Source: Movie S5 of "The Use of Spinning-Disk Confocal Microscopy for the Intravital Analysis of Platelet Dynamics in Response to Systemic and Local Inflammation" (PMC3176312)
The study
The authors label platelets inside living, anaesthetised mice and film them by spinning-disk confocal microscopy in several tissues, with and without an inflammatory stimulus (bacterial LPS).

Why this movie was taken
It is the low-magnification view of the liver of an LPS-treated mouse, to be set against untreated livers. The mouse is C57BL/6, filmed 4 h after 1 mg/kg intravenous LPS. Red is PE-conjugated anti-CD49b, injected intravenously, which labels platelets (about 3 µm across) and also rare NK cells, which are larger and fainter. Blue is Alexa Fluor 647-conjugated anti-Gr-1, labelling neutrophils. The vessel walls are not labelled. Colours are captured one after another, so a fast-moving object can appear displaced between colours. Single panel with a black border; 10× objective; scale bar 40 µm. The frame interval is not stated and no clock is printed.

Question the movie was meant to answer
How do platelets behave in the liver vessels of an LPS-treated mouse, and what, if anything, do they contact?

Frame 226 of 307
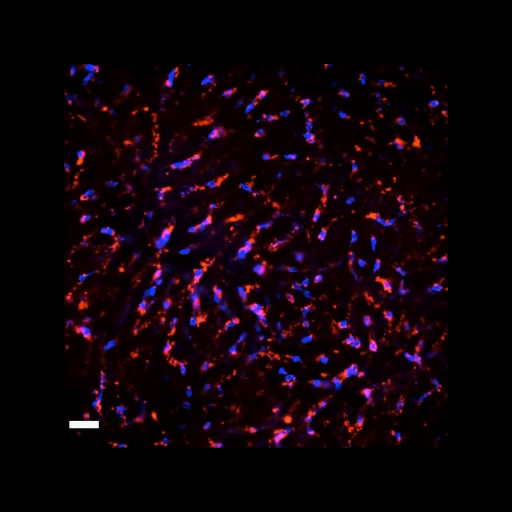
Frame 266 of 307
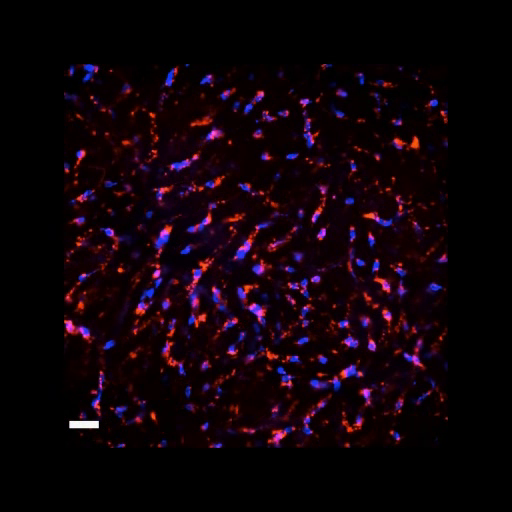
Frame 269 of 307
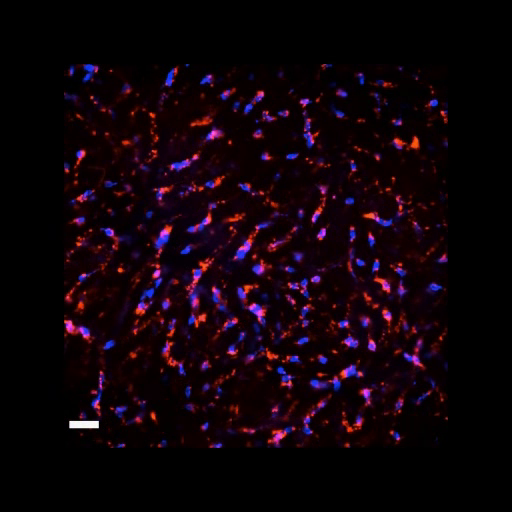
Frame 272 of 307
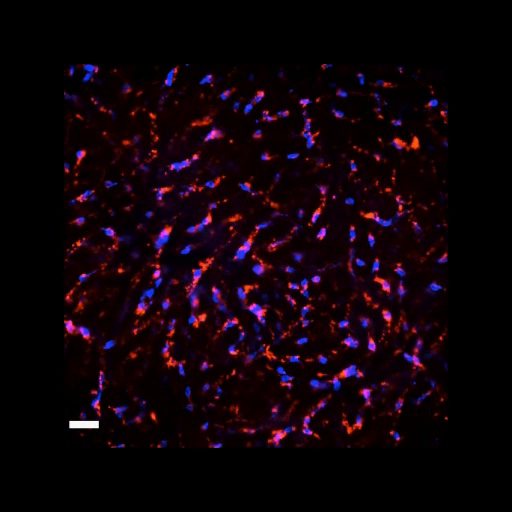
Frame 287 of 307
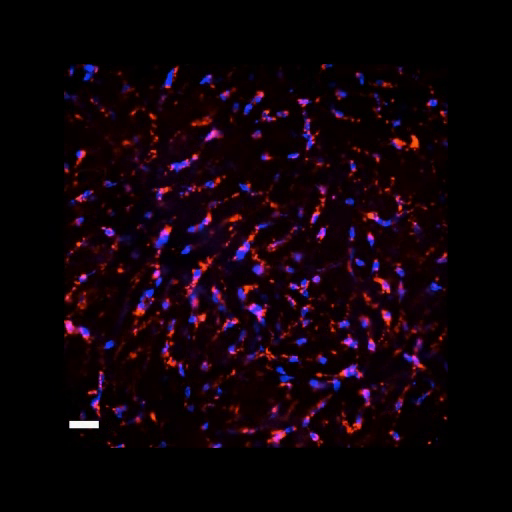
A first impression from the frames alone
A hollow CD49b ring of cell size appears where there had been a compact platelet clump. In the frames, a small CD49b clump here from about frame 61 opens into an oval outline about 10–15 µm long, clearest in frames 218–244, with a dim interior and little Gr-1. It becomes beaded again by about 272. A smooth rim is what a CD49b-expressing lymphocyte should look like, and NK cells carry CD49b; platelets arranged around an unlabelled cell would give a beaded rim. Inference: this may be an NK cell, or platelets coating a cell other than a neutrophil such as a monocyte. The notes do not describe it.

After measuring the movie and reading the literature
Hollow ring: probably platelets around a Gr-1-dim cell
One red oval seen late in the movie is real but not empty: it sits on a slowly moving cell that carries dim Gr-1 label throughout, and its uneven, changing red coat is most simply platelets wrapped round a white blood cell, as the paper describes for neutrophils, although the type of cell is not proven.

The first reader saw a CD49b clump open into a hollow oval and proposed an NK cell, or platelets round a cell other than a neutrophil. The deciding tests, a platelet-only marker, Ly6G versus Ly6C and NK1.1, cannot be run on this movie, and this is one object.

The oval exists. Each unique image is held about six frames; in about nine of them (frames 211-259) a red outline about 14-17 by 8-9 µm surrounds a dimmer centre. The dip is modest, and 29 of 37 lasting ring-like sites dip as deeply.

Two parts of the description fail. The oval is not free of Gr-1: the blue channel shows a filled oval there, above the lower quartile of red objects in 49 of 49 images, with none in its surround. The blue is not spill from red, since it falls as red rises (r = -0.72). But it is dim: in 0 of 9 ring-phase images does it reach the 5th percentile of blue-dominant cells, and in 5 of 49 overall. Nor does the history begin with a clump. The object is a Gr-1-positive cell with three or four red beads in frames 19-37, then red-filled, then hollow, then a blue body with a red strip in frames 283-307. It moves about 27 µm. Its total red rises about fourfold, the field's by a fifth.

The paper's NK cells are smooth red rings (Fig. S2; Movie S4). The single S4 cell stays round with almost no Gr-1. Shrunk to a similar resolution, its rim CV never exceeds 0.19 in 28 frames; the oval exceeds that in 7 of 9 ring-phase images, but not in frames 223 and 229. Movie S7 shows CD49b rims round bright Gr-1 cells, and S8 with Fig. S6 a horseshoe against one. By flow, platelets carry no Gr-1 (Fig. S4A).

The best reading (inference, about 70%) is platelets rearranging on a moving Gr-1-dim leukocyte. The paper reports the behaviour for neutrophils: aggregates 'wrap around' them, flow over them and slough off. What is seen is a red coat changing on a blue-positive object; that the red is platelets, which cell it is, and why the coat changes are untested. An NK cell, especially one carrying Ly6C, remains possible (about 18%), because clone RB6-8C5 is described elsewhere as anti-Ly6C/G (abstract only). I score it low.

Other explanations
(1) NK cell with its own CD49b rim, including a Ly6C-positive one: about 18%. FOR: authors' NK cells are smooth red rings (Fig. S2; S4); 2 of 9 ring-phase rims are as even; dim Gr-1 could be Ly6C, as the clone is RB6-8C5. AGAINST: the one S4 NK cell keeps a round outline throughout with Gr-1 90th percentile 29-35 against 90-151 here (different exposure and probably magnification); rim peaks here are as bright as platelets, whereas the authors call NK cells fainter; a fourfold rise in red from a beaded start is not expected of a membrane marker. n = 1 reference NK cell. (2) Chance overlap of platelets with a Gr-1 cell at another depth: about 9%. FOR: ring-like sites are common (112). AGAINST: red and blue travel together for 49 images. (3) Compression or display artefact: about 3%. AGAINST: the hollow is in luma and lasts about 9 unique images; coarse chroma does limit the Gr-1 figures.

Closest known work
PMC3176312 (opened; nearest, the source): same labels, tissue and stimulus; changing platelet aggregates wrap round Gr-1 neutrophils, and NK cells are shown as red rings. What is left as new: only that this one cell is Gr-1-dim and was followed through coated, hollow and strip-like stages; its identity is unknown. PMC7527534 (opened, passages only; review): platelets form aggregates that encase Kupffer cells, and effector T cells dock on sinusoidal platelets; no CD49b ring in those passages. PMC3056712 (abstract opening only): RB6-8C5 is anti-Ly6C/G and binds leukocytes besides neutrophils. PMC5297472 (abstract opening only): platelet rosettes round polymorphonuclear cells in patient blood. PMC1550823 (abstract opening only): platelet and leukocyte sticking in liver sinusoids of septic rats.

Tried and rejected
First NK measurement in S4 was contaminated by the printed arrow; redone with the arrow masked and again in 28 frames, at native size and shrunk 2.1x. The shrink assumes a 20x objective with a 20 µm bar, which the text I read did not show. Bleed-through of red into blue: rejected, and blue spill from the surround: rejected. Repeated frames: only the last frame of each hold was used. Drift of about 8 px corrected. Whole-field bleaching or defocus: field blue stays 15.6-16.6; local defocus of this cell cannot be excluded. Early track points (frames 7-13) not used. The eroded-mask red core/rim ratio in a check was above 1 in every ring-phase image (1.27-1.59), so it did not show a hollow; the oval is too small and off-centre for that mask, and the luma minimum did show it. Two rim-evenness versions (12 sectors; 8 sectors) give slightly different values.

